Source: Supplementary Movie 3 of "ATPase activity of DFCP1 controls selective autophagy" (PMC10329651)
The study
The authors ask what DFCP1 does during autophagosome formation, using human U2OS cells in which endogenous DFCP1 is removed and replaced by low levels of tagged wild-type or mutant DFCP1. DFCP1 binds the lipid PtdIns3P and marks omegasomes, the regions of the endoplasmic reticulum where autophagosomes assemble.

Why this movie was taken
It is the wild-type case in the knockdown/rescue cells. Endogenous DFCP1 was depleted for 2 days, and the cells stably express mNeonGreen-DFCP1 wild type (green, omegasome marker) and SNAP-LC3B stained with a far-red SNAP dye (magenta, phagophore and autophagosome marker). Cells were starved in EBSS and imaged live in a small cropped field; images were deconvolved. Three stacked panels: top, both channels merged; middle, mNG-DFCP1; bottom, SNAP-LC3. One frame every 2 s, 201 frames; the printed clock runs from 00:00 to 06:40 (min:s). Scale bar 1 µm.

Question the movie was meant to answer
How do the DFCP1 and LC3B signals change in shape, size, brightness and relative position over time at a single site in a starved cell?

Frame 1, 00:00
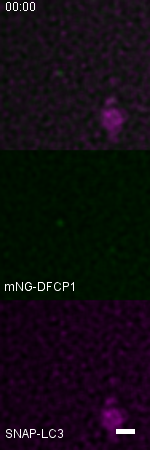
Starvation in EBSS removes amino acids, and this U2OS cell should be responding by building autophagosomes. In the known pathway, loss of mTORC1 activity releases the ULK1 complex, and the VPS34 lipid kinase then makes PtdIns3P on patches of endoplasmic reticulum. DFCP1 binds that lipid and marks the patch as an omegasome. PtdIns3P also recruits WIPI2, which brings in the machinery that attaches LC3B to the lipid of the growing phagophore, so LC3 normally joins after DFCP1. The phagophore then expands, closes and leaves the omegasome. Here tagged wild-type DFCP1 replaces the depleted endogenous protein, so the movie sets the normal timing against which mutants can be judged.

At the start, one site appears to be at a very early stage: DFCP1 has gathered into a single faint, near-diffraction-limited punctum with no LC3 above background, as expected for a nascent omegasome before LC3 lipidation. One frame cannot exclude an omegasome that is fading, or a transient one. Nearly 4 µm away, LC3 labels a body about 1 µm across, with a smaller LC3 spot beside it and no clear DFCP1. This is probably an autophagosome that has already left its omegasome, or an autolysosome; without a lysosomal marker the two cannot be separated.

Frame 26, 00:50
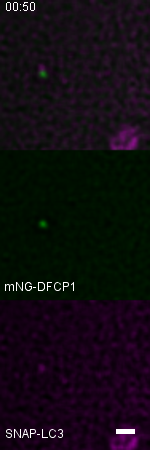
The omegasome is growing, and LC3 is joining it early. DFCP1 at the site becomes about three times brighter in 50 s, with brief dips at 00:10 and 00:24 that could be shifts in focus. This argues against the fading omegasome considered earlier. More DFCP1 probably means that VPS34 is making PtdIns3P faster than it is removed, giving DFCP1 more lipid to bind, although the spot is still too small to show a ring.

A faint LC3 punctum first stands out at the site at 00:16, recurs in most frames from 00:20 and strengthens after 00:34, fitting the first LC3 lipidation on a young phagophore. A trace is already present when the frames from 00:08 to 00:14 are averaged. LC3 therefore follows DFCP1 closely, but the true delay cannot be read: DFCP1 was present at the start, and weak LC3 is hidden by a noisier background.

LC3 overlaps DFCP1 at 00:42, then sits about 0.3 µm to one side at 00:50. The phagophore may lie beside the DFCP1 patch, but the site moves by up to 0.8 µm between frames, so a delay between channels could also separate them.

The large LC3 body drifts more than 1 µm away, still without DFCP1, so it behaves as a separate, later-stage compartment.

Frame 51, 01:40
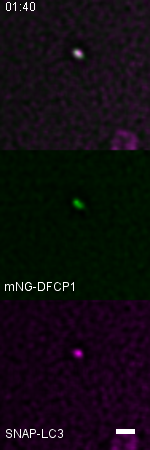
The site has committed to building a phagophore: LC3 rises about fourfold, fastest between 01:06 and 01:24, while DFCP1, after dimming around 00:58 to 01:00, becomes brighter than before. LC3 is probably being lipidated quickly onto a growing membrane while the omegasome still holds ample PtdIns3P, so assembly has not yet passed into release.

DFCP1 also changes shape, from a round spot to a short rod about 0.7 µm long by 01:32. LC3 stays compact near its middle, with DFCP1 extending past it. The omegasome may be widening around the phagophore, but a tilted ring or two unresolved DFCP1 patches would look similar.

The site leaps 2.2 µm in the 2 s after 00:50, travels more than another micrometre until about 01:08, then settles, probably carried by moving ER. Both markers travel together, so they appear physically linked. The LC3 offset seen at 00:50 pointed along the coming leap, as expected if LC3 is recorded slightly after DFCP1, and the two overlap closely once movement slows. A channel delay therefore explains that offset better than two separate structures.

The large LC3 body shows a hollow rim at 01:06, consistent with LC3 on a membrane-bound vesicle, and still lacks DFCP1.

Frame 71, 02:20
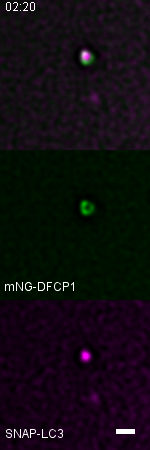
The omegasome is opening into a ring, and the phagophore is growing in close contact with it. The opening begins earlier than a single late step: DFCP1 shows a small ring with a dim centre at 01:48 and again at 01:56, is rod-like between these at 01:54, is mostly a C shape from 02:00 to 02:06, closes to a ring at 02:08, looks two-lobed at 02:14, and is a ring nearly 0.9 µm across by 02:20. This alternation suggests a ring turning between edge-on and face-on views, which favours the tilted-ring reading of the earlier rod, although real bending could contribute.

The growth itself is steadier than the shape. Total DFCP1 and total LC3 at the site each roughly double over these 40 s, so PtdIns3P-rich membrane and lipidated LC3 are probably being added together. DFCP1's lower peak at 01:46 to 01:48 is signal spreading into the ring, since its total rises.

At 02:20, LC3 fills much of the ring but sits toward one side, leaving DFCP1 exposed on the other. The PtdIns3P-rich ER probably cradles the expanding phagophore; DFCP1 shows no sustained loss, so release has not begun.

The large LC3 body leaves the field, while a faint, mobile LC3 spot without DFCP1 appears separately.

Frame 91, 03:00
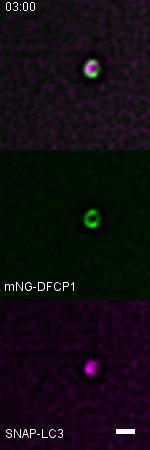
The omegasome has matured into a ring, and the phagophore is expanding within it. DFCP1 is compact and two-lobed at 02:26, opens again by 02:30, and from 02:36 to 02:54 is an almost even, complete ring, reaching about 1.1 µm across. The brief collapse fits a ring tilting toward edge-on, and the later stability suggests a face-on view plus modest real growth. The PtdIns3P-rich ER probably now encircles the phagophore. From about 02:56 one flank weakens, and at 03:00 the ring looks like a C, through tilt, focus or locally less DFCP1.

LC3 broadens from a compact spot or short rod to fill much of the ring's centre, with DFCP1 outside it. By 03:00 LC3 forms a crescent with a dim interior, open on the side of the weak DFCP1 flank. This could mark a growing cup seen obliquely. LC3's peak is lower in several frames, but its total rises by about 40% over the 40 s, so LC3 is spreading over more membrane rather than being lost. The site moves about 0.8 µm just beforehand, so tilt or a channel delay could affect the apparent asymmetry.

Total DFCP1 also keeps rising, giving no sign of release.

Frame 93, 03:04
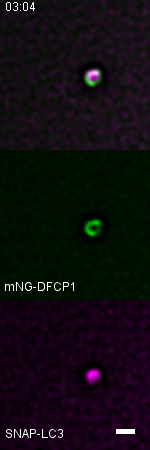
The phagophore stays nested in its omegasome, and these 4 s probably show the pair turning together more than a new step in assembly. Both markers travel about 0.4 µm together, so the growing membrane still appears physically tied to the PtdIns3P-rich ER.

LC3 changes from the open crescent to a filled patch near the ring's centre at 03:02. By 03:04 it is brightest along one edge, where it overlaps DFCP1, leaving DFCP1 exposed opposite. Such quick changes fit a cup or curved sheet tipping in the thin focal plane. The offset grows as movement slows, so a channel delay alone explains it poorly. The earlier crescent is therefore weaker evidence for an open cup, and the refilled centre does not show closure.

The DFCP1 flank that had already weakened by 03:00 stays faint through 03:04, while the rest of the ring is bright. A single thin stretch could reflect tilt or uneven PtdIns3P, and does not indicate release, as total DFCP1 is unchanged.

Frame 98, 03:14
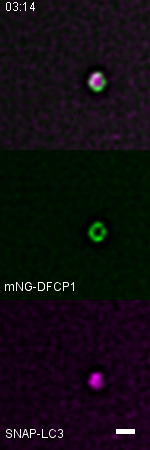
The omegasome holds its ring around the growing phagophore, with no clear new step in assembly over these 10 s. DFCP1 fills the weak flank seen at 03:04 within about 2 s, and the ring then keeps a dim centre and an outer width a little over 1 µm through 03:14. Such a quick recovery fits a change in tilt or focus better than a lasting loss of PtdIns3P there, so the gap was not the start of omegasome breakdown. The ring stays uneven, but its bright stretches shift between frames.

LC3 remains inside the ring and overlaps part of its rim, leaving DFCP1 exposed along the opposite side. As the site slows after drifting about 0.3 µm, this offset persists, so the phagophore probably does sit asymmetrically against the omegasome, or is tilted within it. LC3's peak is slightly lower at 03:14, but it covers a larger area and its total is slightly higher, so LC3 has spread rather than been lost. Its filled outline cannot distinguish an open cup from a closed vesicle at this resolution, and strong DFCP1 argues against release.

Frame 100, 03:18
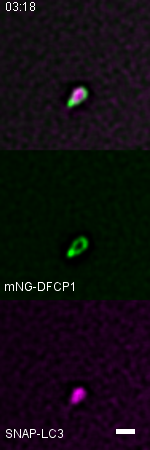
The omegasome and its phagophore are being moved and probably stretched as one unit. The pair shifts about 1.3 µm in 4 s, mostly in the last 2 s, and DFCP1 changes from a ring into a teardrop about 1.5 µm long, with a bright tip leading. LC3 elongates along the same axis and fills the ring's wide part but not the tip. The PtdIns3P-rich ER probably extends past the phagophore here, perhaps pulled by moving ER or a cytoskeletal motor. A tilted ring, blur during the jump or a second DFCP1 patch coming into focus could look similar. LC3 remains centred in the ring despite this speed, so channel delay explains little.

Just before the jump, LC3 again forms a crescent, with its open side facing a weak DFCP1 flank. Its return modestly strengthens the open-cup reading, though tilt remains possible. Both markers stay bright and together, so release has not begun.

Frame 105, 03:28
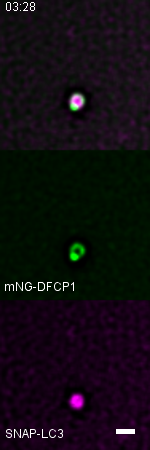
The omegasome and its phagophore recoil together, probably as a brief pull ends. At 03:20 the DFCP1 tip forms a short rod projecting beyond LC3, and the ring behind it narrows. Within the next 2 s the tip draws back about 0.3 µm while the ring hardly moves, and the whole site rounds up. LC3 shortens from an oval to a nearly round patch by 03:28. This fits slackening tension on flexible, connected membranes, though a tilted structure turning face-on would look similar.

The tip does not vanish when movement slows. It remains a bright DFCP1 patch on the same side of the ring through 03:28, so motion blur alone cannot explain the earlier teardrop. The patch could be a PtdIns3P-rich fold or ER connection beside the phagophore, or a second small omegasome joined to it.

Total LC3 is about a fifth higher than at 03:18, continuing its earlier rise, so a more compact shape alone cannot account for the brightening; more lipidated LC3 is probably still being added, with better focus possibly contributing. With the DFCP1 ring still around it, the phagophore shows no sign of release.

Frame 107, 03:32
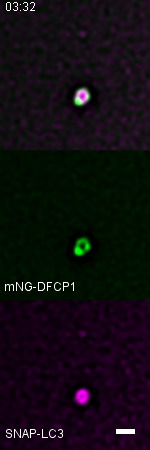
The omegasome and phagophore stay joined, with no new assembly step visible over these 4 s. The pair drifts about 0.4 µm, now away from the side carrying the bright DFCP1 patch, so the patch that led the earlier jump is trailing. Its persistence when travel reverses strengthens the view that it is a real PtdIns3P-rich extension of the site, or a small attached omegasome, rather than blur. The direction also fits continued recoil, though ordinary ER movement could do the same.

LC3 briefly lengthens at 03:30 and reaches the ring's leading edge, then sits back inside the DFCP1 rim by 03:32. Such rapid reversal fits tilt or a small channel delay better than a phagophore pushing out. By 03:32 LC3 has a slightly dim centre, which could be the first hint of a cup or vesicle interior seen face-on; one faint frame cannot show closure. DFCP1 remains strong around it, so release has not begun.

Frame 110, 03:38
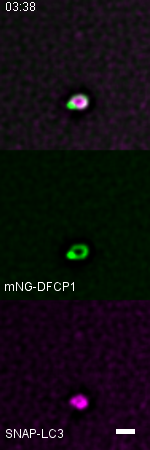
The omegasome and phagophore swing round as one body, probably because the DFCP1-rich extension is being pulled again. Over 6 s the axis from this patch to the ring turns by roughly 30°, mostly after 03:34, while the site drifts about 0.3 µm. The patch moves slightly farther than the ring and ends as a distinct knob beyond LC3. LC3 turns with the DFCP1 ring and tapers toward the knob by 03:38, so force probably passes through connected membranes. The extension may be the ER attachment of the site, though an attached second omegasome would also rotate with it, and passive tumbling remains possible.

LC3's dim centre returns in successive frames and is clearer by 03:38, so the faint hint at 03:32 now has more support. LC3 probably lies on a membrane around an unlabelled interior, as in a deep cup or vesicle, but closure cannot be judged. DFCP1 stays strong around it, so release has not begun.

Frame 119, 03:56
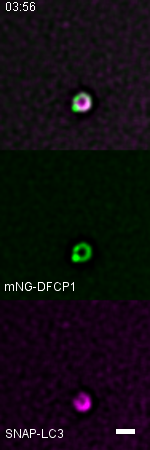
The phagophore now reads clearly as a hollow membrane, with LC3 around a dark interior. After one more tilt at 03:40, when both markers lengthen together, LC3 forms a ring by 03:42 and keeps a dark centre through 03:52. This firms up the deep cup or vesicle suggested at 03:38. The LC3 outline is rounder and nearly as wide as the DFCP1 ring, about 1 µm, which could mean that added membrane has brought it close to the omegasome rim. The DFCP1 ring rounds up too, so part of this is probably a turn toward face-on.

At 03:54 the pair is briefly stretched again: LC3 becomes a comma with a faint tail reaching toward the DFCP1 knob, and DFCP1 lengthens the same way. By 03:56 LC3 is a horseshoe around the dark centre, strong along the flank away from the knob and weak on one side near it, where DFCP1 is exposed as a second bright stretch. That could be the cup's mouth or a tilted wall, so closure remains undecided.

The knob swings and draws closer to the ring, probably as tension eases or the site turns. It stays nearly free of LC3 except during the stretch at 03:54, so the tail could be phagophore membrane drawn along the attachment. The DFCP1 ring remains strong, so there is no release yet.

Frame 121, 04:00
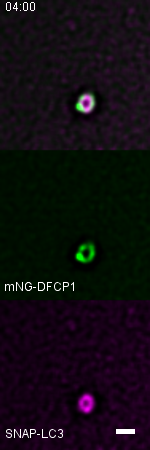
The LC3-labelled membrane now forms an almost even, closed outline around a dark interior, while its omegasome still holds it. At 03:58 the DFCP1 ring and LC3 both lengthen along the axis through the DFCP1 knob, and the ring shifts slightly away from the knob. By 04:00 both have shortened again, after about 0.2 µm of drift. This shared, reversible change fits another brief pull or tilt of linked membranes.

The LC3-weak flank near the knob fills in by 04:00, so the possible mouth noted at 03:56 was probably at least partly a tilt effect. A continuous ring still cannot prove closure, because a deep cup viewed along its axis or cut across its wall would look the same, and 4 s is too short to infer sealing.

DFCP1 thins along one stretch opposite the knob, as it has briefly before, but the rest of the ring and the knob stay bright. PtdIns3P-rich ER therefore probably still surrounds the site, with no release.

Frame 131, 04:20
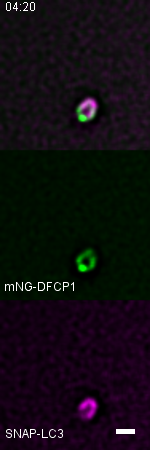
The omegasome and phagophore are becoming polarised, and DFCP1 is starting to leave the far side of the ring. From about 04:10 the arc opposite the knob dims, and by 04:20 it has less than half of its 04:08 DFCP1, while the knob stays bright. LC3 remains strong on that far side and slightly outreaches DFCP1 there, and total LC3 at the site is unchanged, which makes a simple focus loss unlikely, though tilt could contribute. Total DFCP1 falls by less than a fifth, so most of it remains, concentrated toward the knob side. At 04:18 a second DFCP1 bead sits about 0.45 µm from the knob.

This is probably the first sign of omegasome breakdown. Live imaging elsewhere describes omegasomes that, after reaching full size, constrict to one or two DFCP1 dots while the phagophore extrudes (PMC10761139). Constriction toward the knob side, loss of PtdIns3P from the far ER, or both could give this pattern; the phagophore has not been released.

LC3 is again weakest beside the knob, making a horseshoe at 04:20. The site turns by roughly 30° after 04:14, yet this weak side still faces the knob, as at 03:56. That makes a real mouth or LC3-poor contact there more plausible than the even outline at 04:00 suggested. The brief pointed shape at 04:14 reverses within 2 s, fitting another pull or tilt.

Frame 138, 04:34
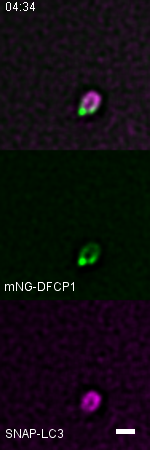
The omegasome is gathering DFCP1 toward the knob side while the far side of its ring empties, so the polarisation suspected at 04:20 now looks real. The far arc drops by roughly another third to half by 04:34 and stays dim across several orientations, even where LC3 is bright, which a single tilt or focus change explains poorly. Total DFCP1 barely changes over these 14 s, so redistribution toward the base fits better than simple loss from the membrane.

DFCP1 at the base often resolves into two beads about 0.5 µm apart: beside the knob at 04:24 to 04:26, then clearly flanking the base of the LC3 body from 04:30 to 04:34. Two beads are expected if a narrowed ring is seen edge-on, so the omegasome may be constricting around the base of the phagophore; two separate PtdIns3P-rich patches would look similar.

The knob swings roughly 50° around the site between 04:24 and 04:28, then partly back, yet stays joined. It also stands out more clearly from the LC3 ring, as a flexible ER tether would.

LC3 fills in beside the knob at 04:28 and is nearly continuous again by 04:34, which weakens the fixed mouth proposed at 04:20. Closure remains unproven, and residual DFCP1 around the LC3 membrane means release is incomplete.

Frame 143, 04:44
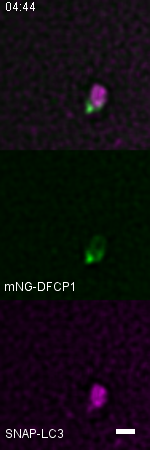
The omegasome now loses DFCP1 quickly while LC3 stays on the phagophore, so the two markers are clearly separating in time. Total DFCP1 falls by about a third between 04:34 and 04:44, mostly after 04:36, while total LC3 hardly changes, so defocus is not the main cause. The far arc is reduced to a thin outline, leaving most of the signal in the knob and the adjoining base, where two DFCP1 beads remain about 0.5 µm apart at 04:44. The knob also dims by about 30% from 04:38, so it is not fully spared. The omegasome may be constricting at the base, PtdIns3P may be falling across the site, or both; DFCP1 alone cannot tell these apart.

LC3 keeps a nearly continuous outline with a dark interior through 04:42, favouring a deep cup close to sealing or a sealed vesicle. In HEK293 cells, electron microscopy found phagophores beside still-large omegasomes already closed or nearly closed (PMC9562894). By 04:44 LC3 looks narrower and filled, with a faint tail toward the knob. Such a quick change fits tilt or a brief pull better than collapse; the tail could be LC3 membrane drawn along the attachment, or motion blur.

The knob and LC3 body drift about 0.4 µm together, so the tether appears to hold and release is incomplete.

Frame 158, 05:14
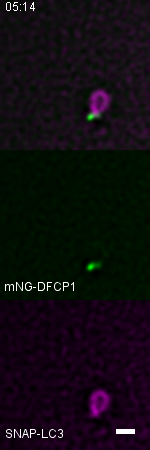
The omegasome has withdrawn from most of the phagophore, leaving DFCP1 only at a small attachment at its base. Two processes seem to run together. At the base, the paired DFCP1 beads merge by about 04:50 into one short stalk that condenses toward a compact spot, as expected if the omegasome's neck is narrowing. Around the phagophore, a faint DFCP1 ring still matches the LC3 outline at 04:48 to 04:54 and then fades almost to background by 05:08 without shrinking first, so DFCP1 is also lost from that membrane in place, perhaps as PtdIns3P falls.

The knob flickers but holds at roughly half to three-quarters of its earlier strength, bright at 05:08 and 05:14 with dips at 05:04 and 05:10. It has therefore weakened but outlasts the ring.

LC3 is a ring again by 04:48, confirming that its filled shape was transient. Its outline stays about 1 µm wide but lengthens and covers about a fifth more area, with almost no change in total LC3, so existing LC3-labelled membrane is probably opening out, growing without further LC3, or extruding from the omegasome. By 05:14 it tapers toward the DFCP1 spot. This fits a nearly closed or closed autophagosome tethered at one point, perhaps where it will seal. The continued contact shows that release is incomplete.

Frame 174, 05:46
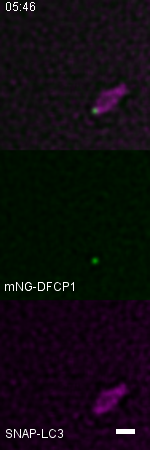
The last DFCP1 at the omegasome is now fading, while the LC3-labelled autophagosome stays attached to it. By 05:20 the short stalk has condensed into one bright, round spot at the tapered base. The spot then falls to well under half by 05:36, rebounds briefly at 05:42 and is faint again by 05:46, so the knob that outlasted the ring is now losing DFCP1 too. PtdIns3P is probably running down at this last contact, or its ER patch is shrinking as constriction finishes. Total LC3 falls by only about a tenth, so defocus or bleaching cannot explain the DFCP1 loss.

The LC3 membrane keeps a ring until 05:24, then becomes broader and irregular, with its hollow only partly visible. By 05:46 it is a spindle about 2 µm long with DFCP1 at one tip. The LC3 body and the DFCP1 spot both shift in the same direction between 05:44 and 05:46, by roughly 0.5 µm. This fits an outward pull, perhaps by a motor, against a tether that still holds, though tilt could also lengthen the outline. Release is not complete, and closure remains unproven.

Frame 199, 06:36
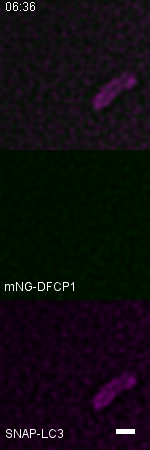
The omegasome has shrunk to a barely detectable trace of DFCP1, while the LC3-labelled membrane persists. The DFCP1 spot stays at one tip of the LC3 body, fades through 06:12 and is lost to the eye after about 06:20. Averaging frames still shows a trace at the tip from 06:20 to 06:36, so it is nearly but not fully gone. Total LC3 falls by only about a sixth, so defocus or bleaching alone is an unlikely cause. PtdIns3P at this contact has probably been turned over, or the patch has become too small to hold much DFCP1.

The LC3 membrane remains flexible. It shortens into a wider, hollow triangle by 06:02, then in the 2 s to 06:16 the whole body jumps more than 1 µm and lengthens from about 2.2 to 2.9 µm, with a thin leading extension. It settles to a rod about 2.6 µm long, bent at 06:28 and straighter at 06:36. The tip and its fading DFCP1 move about 1 µm in the same jump, so the tether is not a fixed anchor. Such a fast lengthening fits a pull by a motor or moving ER, with tilt contributing, rather than membrane growth.

This ends the main DFCP1-positive phase and fits approaching autophagosome release, but the LC3 body does not clearly travel away from the last trace. Closure is unproven.

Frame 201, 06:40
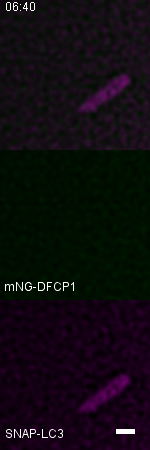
The LC3-labelled membrane continues with almost no visible omegasome and is still being pulled or is sliding through the cytoplasm. It barely changes until 06:38, then within 2 s becomes straighter and narrower and lengthens from about 2.7 to just over 3 µm. Both ends shift the same way, the tapered end by about 0.7 µm and the blunt end by about 0.3 µm, so stretch and transport probably combine, although tilt or motion blur could add length.

A DFCP1 speck still touches the LC3 tip at 06:38, above noise and continuing the faint trace before it; at 06:40 it is at the limit of detection. A little PtdIns3P-rich ER may therefore remain at this contact.

At this wild-type site, DFCP1 is gathered first and LC3 is detectable within about 20 s of the start. Both then increase together as a ring surrounds the growing phagophore, after which DFCP1 retreats to one contact and dwindles while LC3 remains. This fits omegasome constriction and phagophore release, but the movie ends without proving closure, full separation from the ER or lysosome fusion.

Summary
In starved cells, PtdIns3P-rich ER recruits DFCP1 and supports assembly of the LC3-labelled phagophore. Here DFCP1 is already a faint punctum at 00:00, and LC3 becomes detectable with it by about 00:16 to 00:20. Both then rise almost in parallel until about 04:00, as expected if LC3 lipidation and omegasome growth run together. DFCP1 becomes a rod by 01:32, shows a first ring at 01:48, and from 02:30 is mostly a ring about 1.1 µm across, with LC3 inside. A DFCP1-rich knob projects beyond LC3 from about 03:18, and from 03:42 LC3 clearly outlines a dark interior. From about 04:10 the far side of the DFCP1 ring empties first while LC3 stays. At the base DFCP1 forms two beads (about 04:30 to 04:46) that merge into a stalk and then one spot by 05:20; a faint ring around the phagophore fades in place. The spot dims to a trace by 06:36. LC3 persists, ending as a rod about 3 µm long. The merging beads favour omegasome constriction, and the ring fading in place favours loss of DFCP1 or its lipid; both may occur. The markers moved together throughout, so omegasome and phagophore were probably physically linked.

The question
The movie answers this clearly for shape and relative position at one site, less well for onset and only partly for mechanism. DFCP1 is visible before LC3, but only by seconds within the movie: the lag cannot be timed, because DFCP1 was present at the start and faint LC3 is harder to detect. DFCP1 goes from spot to ring around LC3 (by 02:20), to ring plus knob (03:38), to beads at the base of a strong LC3 outline (04:34), then to a single spot (05:20) and a trace (06:36). Its total peaks near 04:00 and has fallen to about a quarter by 05:14. LC3 goes from spot to hollow ring to elongated body; its total plateaus near 04:00 to 04:45 and later falls by about a fifth. Tilt, focus and a display ceiling on the bright knob limit exact sizes and intensities. Closure and full release are not shown.

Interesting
1. DFCP1 leaves asymmetrically, with a nearly LC3-free knob surviving longest. Work from other recordings describes omegasomes constricting to one or two DFCP1 dots as the phagophore extrudes, and this late step depends on DFCP1's ATPase (PMC10761139). The two beads here fit a narrowing ring seen edge-on, and the companion wild-type site shows the same stage. The knob itself could be the last ER contact, near the closing mouth, or a second small omegasome. I am confident of the pattern but unsure of its identity. Test it with ER, WIPI2 and independent PtdIns3P markers, plus correlative electron tomography; acute VPS34 inhibition would show whether lipid loss alone reproduces the retreat, and ATPase mutants whether constriction drives it.

2. The LC3 outline grows to nearly twice its 04:00 area, and lengthens from about 1 µm to 3 µm, as DFCP1 retreats and without any rise in total LC3. Much of the lengthening comes in sudden steps, such as 06:14 to 06:16, that fit pulling. It could also be opening of folded membrane, growth without more LC3, or an elongated, possibly unclosed, compartment. I am confident of the elongation, but not of any added membrane. Test with fast volumetric imaging, a closure reporter and syntaxin 17.

3. The omegasome and phagophore jump, recoil and swing together, including 2.2 µm in the 2 s after 00:50. Motors or moving ER may pull on a flexible tether. Shared motion is clear; force is a guess. Image ER and microtubules, then add nocodazole or inhibit dynein.

